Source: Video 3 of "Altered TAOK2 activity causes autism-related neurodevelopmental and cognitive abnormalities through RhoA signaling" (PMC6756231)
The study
The authors use Taok2 heterozygous and knockout mice, and TAOK2 variants found in people with autism, to ask what this kinase does in brain structure, behaviour, dendrites and synapses. One part asks whether the small GTPase RhoA, a regulator of the actin cytoskeleton, is involved.

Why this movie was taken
It belongs to the test of a commercial chemical RhoA activator, CN01 (1 U/ml in the matching figure). A cultured cortical neuron from a Taok2 knockout mouse, 14 days in vitro, expresses Lifeact-GFP, a peptide that labels F-actin. The same cell was filmed before (left, "KO") and after (right, "KO+ CN01") treatment, so the panels are successive recordings played side by side. The view shows dendritic filopodia/spines. Grey display appears inverted: darker means more Lifeact-GFP. Epifluorescence, 60x objective; one image every 2 s for 5 min per recording. No scale bar or clock; the delay after adding CN01 is not stated.

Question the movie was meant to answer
Does CN01 affect the distribution of F-actin, or the movement of dendritic protrusions, in a Taok2 knockout neuron?

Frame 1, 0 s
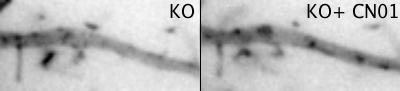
This is a stretch of dendrite from a Taok2 knockout cortical neuron, with the slender filopodia and spine-like protrusions on which excitatory synapses form. Actin filaments support these protrusions: polymerisation pushes the membrane out, while disassembly and myosin pulling draw it back, so filopodia can probe and spines can change shape within seconds to minutes. In other cells, RhoA acts through ROCK to raise myosin contractility and restrain cofilin, and through formins to build filaments. The experiment asks whether activating RhoA with CN01 changes actin placement or protrusion movement when TAOK2 is missing.

Before treatment, Lifeact-GFP is fairly even along the distal shaft and patchier in the thicker stretch, while F-actin is most concentrated in a compact, rod-shaped protrusion head whose link to the shaft is too faint to see. A long, thin filopodium nearby holds far less. After CN01, that filopodium is still there, but the actin-rich head is weaker and arched, and the shaft now carries distinct F-actin foci, including several along the formerly smooth part. This could reflect actin reorganised by RhoA, but spontaneous remodelling between recordings, a focus shift, or spines pointing along the optical axis could also contribute. One frame cannot yet show motility.

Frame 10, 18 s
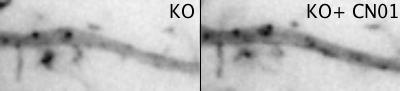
Before CN01, the knockout dendrite is already rearranging its F-actin within seconds. A faint, elongated patch in the thick shaft builds up from about 8 s and condenses into a compact, round focus by 16 s, while a second focus sharpens nearby. This probably reflects local polymerisation or bundling, perhaps in a spine seen end-on. The rod-shaped head becomes rounder and the small curved protrusion beside it bends into a hook, whereas the long filopodium holds its length.

After CN01, the actin-rich cluster on the thick shaft becomes denser, but the distal foci fade and smear after about 6 s, so they are not a stable rearrangement. The arched head and filopodium change little.

Shaft foci therefore form without CN01 and dissolve in its presence, which weakens the earlier suggestion that they mark RhoA activation. Some of the sharpening before treatment could be focus drift, because small structures outside the shaft fade meanwhile.

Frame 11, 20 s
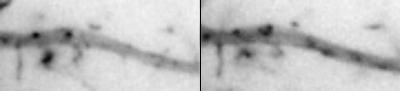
The knockout dendrite holds its actin pattern over these two seconds, in both recordings. Before CN01, the two compact foci on the thick shaft, the shortened head and the hooked protrusion keep their places, and the long filopodium shows no clear extension or retraction. The newer focus has therefore lasted since about 16 s, so it is more than a single-frame flicker. Because Lifeact binds and releases F-actin quickly, a steady signal probably means that filaments are being replaced about as fast as they are lost, rather than standing still.

After CN01, the cluster on the thick shaft, the arched head and the filopodium also persist. The three original distal foci stay faint: the strongest now has less than a third of the contrast it had at 6 s, while the thick-shaft cluster and a small object outside the shaft remain sharp. Local actin loss therefore explains it better than defocus. An elongated patch has begun to gather a little farther along the shaft, away from the original foci. Two seconds is too short to show a difference in motility between the recordings.

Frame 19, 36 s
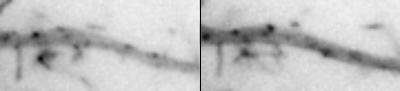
Before CN01, the knockout neuron remodels its most actin-rich protrusion within about 15 s. The head, still somewhat elongated at 20 s, bends into a dense crescent by 26-28 s. It then opens into a weaker V, with F-actin concentrated at the bend and two fainter arms. Polymerisation along the arms with disassembly in the body could do this, although a thin, ruffling head tilting in and out of focus would look similar.

The newer shaft focus spreads from 26 s and is nearly gone by 34 s, while its neighbour stays sharp, so a uniform focus shift is unlikely to explain its loss. Small foci meanwhile appear along the distal shaft and where the hooked protrusion meets the shaft.

After CN01, the shaft cluster tightens from two lobes into essentially one round focus by about 30 s. The distal patch that began to gather at 16-20 s condenses into a distinct focus, as the original distal foci remain faint, so actin has changed site along this stretch. The weaker head and filopodium change little. Here the head looks quieter than before treatment, but it bent and weakened without CN01 too, so its altered form is poor evidence of a drug effect.

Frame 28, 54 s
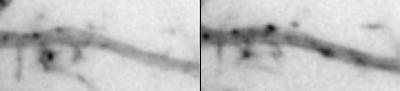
Before CN01, the knockout neuron moves the F-actin in its most active protrusion head from one side to the other within about 10 s. The dense spot at the bend weakens from about 42 s while the upper arm thickens and curls inward. By 48 s actin outlines a loose ring with a new concentration opposite the old one, which condenses into a compact focus by 54 s. Filaments probably disassemble at the old site as others assemble or bundle at the new one, though a thin ruffle folding over itself could also stack signal there. A faint strip now seems to join the head to the shaft, perhaps its neck.

The small distal shaft foci fade by about 44 s, and the long-lived focus in the thick shaft weakens after 48 s.

After CN01, the shaft-edge focus persists, and so does the distal focus that assembled from about 16 s; it is not one of the foci present at the start. The head draws its arched arms in towards a compact spot without leaving its place. The outer part of the long filopodium loses about half its F-actin signal between 36 and 54 s, while its inner part stays labelled, so the treated cell is not static. The contrast in the heads suggests slower remodelling, but comes from a few structures in one cell.

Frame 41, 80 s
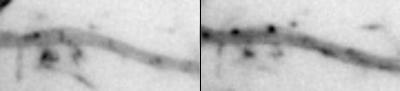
Before CN01, the knockout neuron sends F-actin back across its active protrusion head. The compact focus holds until about 62 s, spreads into a band by 68 s and an even, rounded patch by 72 s, then gathers on the opposite side by 80 s with a tail trailing behind. Filaments probably disassemble or unbundle at one site and reassemble at another, so the head repeatedly reshapes without leaving its place, although a ruffle turning in depth could look similar.

Actin also builds again where the hooked protrusion meets the shaft, appearing by 62 s and fading after 72 s, perhaps a passing assembly at its base. A row of small foci in the thick shaft gives way to one main focus by 76 s.

After CN01, two thick-shaft foci persist, one roughly doubling its contrast with the shaft, while the distal focus weakens and spreads. The outer part of the long filopodium fades almost to background by about 70 s, leaving an actin-rich stub. The head changes only modestly and stays anchored. Its peak signal is close to that of the untreated head over this interval, so faintness alone is unlikely to hide switching on the scale seen before treatment.

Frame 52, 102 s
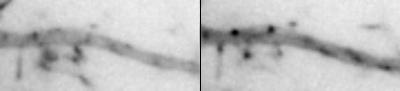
Before CN01, the knockout neuron disperses F-actin in its most active protrusion head while concentrating it in the hooked neighbour. The head's dense focus stretches along one edge by 84-88 s, then weakens into a broad patch by 92-94 s, and a fainter lobe hangs from it by 102 s. In the hooked protrusion, diffuse signal gathers near the shaft from about 94 s and forms two linked foci by 102 s. The opposite changes argue against bleaching or a uniform focus shift. Probably each protrusion balances filament assembly and severing locally, though tilting could contribute.

The long filopodium also changes inside its fixed outline: F-actin builds near the tip from about 82-86 s and reaches mid-length by 94-98 s. In other dendritic filopodia, tip assembly is balanced by myosin-II-driven retrograde flow (PMC9998662), which would produce such inward spread.

After CN01, actin remodelling continues too: the head tightens into a compact focus by 88 s and stays put, while F-actin builds where the long filopodium meets the shaft from about 84-92 s and some signal returns along its outer part. That filopodium is therefore not inert. The thick-shaft foci also persist. Slower rearrangement of the treated head remains plausible, but remodelling has not stopped, and RhoA's role in the basal accumulation is unproven.

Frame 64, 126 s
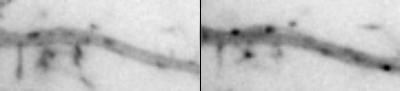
Before CN01, the knockout neuron reshapes F-actin in two neighbouring protrusions at once. In the active head, the broad patch gathers into a dense focus by 110 s while its hanging lobe lengthens into a tail. That focus then weakens, and by 126 s actin forms an arch with a new concentration on the opposite side, the tail having drawn in or blurred. The hooked protrusion's two foci give way to one: the outer focus spreads as the segment next to the shaft thickens, leaving a nearly straight rod by 126 s. Probably its filaments bundle and align, although rotation could also hide the bend.

The actin that built at the long filopodium's tip continues inward, strengthening the inner half from about 106-114 s and reaching the shaft by 118-124 s, roughly 35 s from tip to base, while the tip stays in place. This fits retrograde flow balanced by tip assembly: a filopodium of constant length is not a static one.

After CN01, the head stays compact and anchored, but F-actin builds into a dense focus at the far end of the distal shaft by 118-126 s while others along that stretch weaken. The accumulation at the filopodium's base fades. Treated actin thus still turns over locally, although protrusion shape changes less here than before treatment.

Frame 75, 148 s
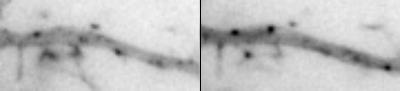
Before CN01, the knockout neuron pulls the F-actin of its most active head into a shorter, denser arch. A focus sharpens on the side facing the neighbouring protrusion by 130 s, while the outer limb draws in. By 140 s actin forms a compact cap, which weakens slightly by 148 s. Myosin pulling or filament loss from the limb could do this, though tilting remains possible.

The neighbouring rod gains a side bulge by 136-140 s, then loses signal at its outer end, leaving F-actin nearer the shaft. Its straightening was therefore brief. A thin process beyond it becomes traceable as a continuous strand, through extension or by coming into focus. On the distal shaft, one focus fades as a denser one appears at the opposite edge from 144 s, suggesting new local assembly.

After CN01, the head, both thick-shaft foci and the far distal focus hold their positions, the head weakening slightly. This strengthens the contrast in remodelling within this cell, but does not establish RhoA as its cause.

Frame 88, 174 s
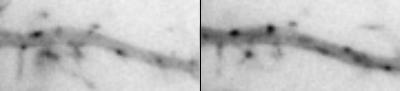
Before CN01, the knockout neuron disperses F-actin from the neighbouring protrusion while building it elsewhere. That protrusion's signal contracts into a dense focus near the shaft by 160 s, then drops sharply by 166 s and stays low. Actin in the adjacent shaft fades over the same period, so a shared local loss of filaments is plausible. The active head also spreads after 160 s, with its denser part shifting across it. Meanwhile the thick-shaft focus strengthens and elongates, which argues against general bleaching. The thin process loses its traceable near segment, perhaps by leaving focus, so its continuity at 148 s is poor evidence of extension. The distal focus that formed around 144 s persists, supporting real assembly there.

After CN01, a new focus forms on the edge of the distal shaft from about 166 s, while the older shaft foci and compact head stay in place. The treated neuron can therefore still start new actin accumulations, even though its head remodels less. Persistence of existing foci seems to differ more than the ability to assemble new ones.

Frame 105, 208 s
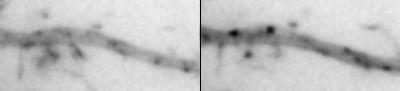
Before CN01, the knockout neuron takes apart its strongest thick-shaft F-actin focus within about 6 s of 180 s, leaving a faint patch; this site had held actin, with fluctuations, since about 6 s. The active head condenses over the same seconds, so defocus or bleaching is an unlikely cause; rapid severing or unbundling is more likely. Actin then builds at the base of the long filopodium, spreads along the shaft edge by 196-202 s and weakens, while the filopodium keeps roughly its length. The head's focus disperses after 186 s into two limbs, with a faint neck now linking it to the shaft. The neighbouring protrusion regains F-actin as a short rod, so its earlier loss was reversible. The distal focus dating from 144 s fades and others appear farther along.

After CN01, the two thick-shaft foci and the anchored head persist. The far distal focus softens but stays in place, while the newer one on the distal shaft edge loses more of its contrast. Persistence after treatment is therefore strongest in the thick shaft, weaker along the distal shaft, and not shared by every focus.

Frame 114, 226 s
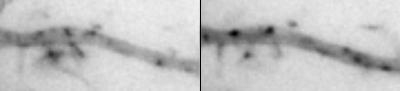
Before CN01, the knockout neuron collapses the two-limbed actin array in its active head into one dense mass. The limb farther from the shaft fades between about 214 and 220 s as F-actin condenses into a band by 220 s, and the densest spot then shifts to the opposite side of the head by 226 s. Limb filaments probably disassemble or are pulled inward while others bundle in the body, although tilting could also stack signal.

The shaft remodels in step: a focus at the start of the thin stretch peaks at 212-214 s and is nearly gone by 224 s, while an elongated focus builds in the thick shaft from 220 s and another farther along strengthens. Such opposite changes suggest local turnover, though focus may have improved around the head.

After CN01, the thick-shaft foci and anchored head persist, the head weakening somewhat. The distal foci now diverge: the far one holds its level and one beside it sharpens by 226 s, whereas the edge focus that formed around 166 s stays faint. That recent accumulation was thus largely transient, although the older foci last.

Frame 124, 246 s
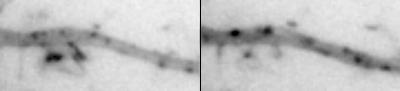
Before CN01, the knockout neuron packs F-actin into its active head and broadens the tip of the neighbouring protrusion. The head's diffuse patch gathers into a dense wedge by 236 s, then lengthens into a bar parallel to the shaft by 246 s. The neighbouring rod keeps its actin focus near the shaft while its outer end widens from about 240 s into a bulb. Branched polymerisation could swell that tip, though a head turning into view would look similar.

The thick-shaft focus that built from 220 s is nearly gone by 240 s. Farther along, one distal focus fades by 236 s and partly recovers, while another appears beyond it by 232 s and persists. Gains beside losses again favour local turnover, although better focus could exaggerate the head's density.

After CN01, the thick-shaft and distal foci stay in place, one of the former softening slightly, and the small head remains anchored but faint. The contrast in remodelling therefore continues, but that faint signal would hide subtle rearrangement.

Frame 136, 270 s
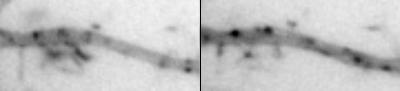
Before CN01, the knockout neuron disperses F-actin from its active head while splitting the neighbouring protrusion's tip into two prongs. The head's dense bar shrinks to a compact focus by 254 s and then spreads into a weak patch by 262-270 s, probably as filaments are severed or unbundled. The neighbour's broad end opens into a fork by 254-258 s. F-actin then strengthens in one prong, forming a curved rod that runs back toward the shaft, while the other fades. The bulb I described at 246 s may therefore have been two unresolved arms rather than a swollen head. Two thick-shaft foci build by 266-270 s, so general bleaching cannot explain the head's loss, although defocus could contribute.

After CN01, the main shaft foci and small head stay in place, but a small satellite forms beside one thick-shaft focus from about 250 s, and F-actin gathers within the long filopodium by 266-270 s. Treated protrusions thus still remodel, but on a smaller scale here.

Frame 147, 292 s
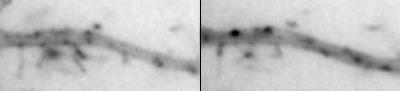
Before CN01, the knockout neuron puts out fine, filopodium-like extensions while taking apart foci in its thick shaft. A short, thin process appears beneath the previously smooth distal shaft from about 284 s and is distinct by 288-292 s. A second, fainter strand reaches from the neighbouring protrusion alongside the shaft from about 284 s. The active head gathers F-actin again, with a slender arm reaching away from the shaft, clearer from about 278 s, and the neighbouring protrusion's outer prong becomes a distinct strand. Formin- or Ena/VASP-driven elongation of bundled filaments could produce such processes.

Actin also builds at the neighbour's base, peaking at 278-284 s and nearly gone by 292 s, as the thick-shaft foci fade. A distal focus assembled by 278-282 s persists. Because thin processes sharpen while shaft foci blur, a focus shift could contribute to both changes.

After CN01, the shaft foci, head and filopodia hold their places, and no new process emerges. Within this cell, protrusions are thus quieter in the treated recording, but without a vehicle-treated comparison, time or imaging effects cannot be separated from RhoA activation.

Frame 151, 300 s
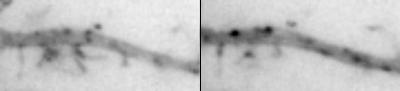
Before CN01, the knockout neuron is still redistributing F-actin as the recording ends. The active head's single dense mass loosens by 294-296 s and F-actin builds on its outer side, forming a second small focus by 298-300 s. In the thick shaft, the focus at the edge nearest the protrusions fades as another condenses at the opposite edge. The neighbouring protrusion weakens slightly while actin strengthens at its base. Gains beside losses probably reflect local assembly and severing, although tilting could contribute in the head. The distal focus dating from about 280 s loses about half its contrast. Similar rises and falls occurred nearby around 225 and 255 s, so actin may be pulsing at a favoured place rather than appearing at random. The fine process beneath the distal shaft keeps strengthening, which supports a real extension.

After CN01, the shaft foci, head and filopodia barely change. Across both recordings, this cell's treated protrusions reshape less and its shaft foci last longer, consistent with RhoA-dependent stabilisation. One cell without a vehicle control cannot establish that cause.

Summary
Dendritic protrusions change shape as actin filaments grow, bundle, are severed and are pulled on by myosin. In this untreated Taok2 knockout neuron, that turnover was fast and local. The most active head went from a rod (0 s) to a crescent (26-28 s) and a ring with one dense focus (54 s). It then became a cap (about 140-148 s), a dense mass (226 s) and a looser pair of foci (300 s). Its neighbour changed from a hook to a rod (126 s), lost much of its signal (166 s), recovered and forked (254-258 s). Most shaft foci came and went within tens of seconds, but one thick-shaft site held actin, unevenly, from about 6 to 180 s, vanished within 6 s and refilled by about 270 s. The long filopodium kept roughly its length while F-actin spread inward from tip to base (about 84-122 s), and fine processes appeared from about 284 s. After CN01, two thick-shaft foci were present almost throughout and strong from about 60 s. The head tightened from an arch to a compact spot within about a minute, then stayed anchored while losing signal. The long filopodium's outer part faded by about 70 s and only partly returned. Distal foci still varied and new ones formed, so actin continued to turn over. Changes in focus or tilt may exaggerate some events.

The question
The movie answers it partly. Movement differs most clearly. Over 20 s, the actin pattern in the two small protrusions and along the shaft changes about four to seven times less after CN01. Faintness does not explain this: giving the untreated head half the contrast and added noise leaves its measured change almost the same. The untreated cell showed no consistent slowing over its five minutes, whereas the treated one was quieter early and quieter still later. F-actin distribution also differs: treated thick-shaft foci are denser and longer-lived, and the head is smaller and usually holds less signal, though its peak matches or exceeds the untreated head's for much of about 90-150 s. Overall brightness is held almost constant in each recording, so total F-actin and bleaching cannot be compared. RhoA activation elsewhere promotes cofilin phosphorylation and a higher local F-actin fraction (PMC7021812), so the direction fits, but this is one cell, without a vehicle control, a RhoA activity readout or a wild-type comparison. Small objects beside the shaft also vary in sharpness more before treatment, so focus drift could inflate the difference.

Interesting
First, the treated neuron's two persistent thick-shaft foci sit at almost the same places as the main untreated foci (16-180 s and 270 s). CN01 may prolong actin at preferred sites, or these may be spines seen end-on. In hippocampal neurons, dendritic actin patches mark spine bases or shaft synapses and stay in place for an hour while their actin turns over (PMC6669925). The overlap is clear, its meaning uncertain. Confocal stacks with a membrane marker and PSD-95 would distinguish these.

Second, the untreated head's densest F-actin switches sides repeatedly (by 54, 80, 126 and 226 s) while the head stays near its place, shifting along the dendrite by less than half a shaft width around 200-240 s. Competing assembly sites could cause this, as could a tilting ruffle. Fast volumetric imaging with Arp2/3 or formin inhibitors would test it.

Third, F-actin moves inward along a filopodium of constant length, as retrograde flow would predict. Traces of it appear after CN01 too, but are too faint to compare speeds. Photoactivated actin, with and without myosin II inhibition, would test whether RhoA changes it.

Fourth, the fork and fine processes seen at 300 s are absent from the first treated frame. They may be short-lived, or RhoA may have promoted retraction, though defocus is possible. Continuous imaging through CN01 or vehicle addition, with and without ROCK inhibition, would separate these.

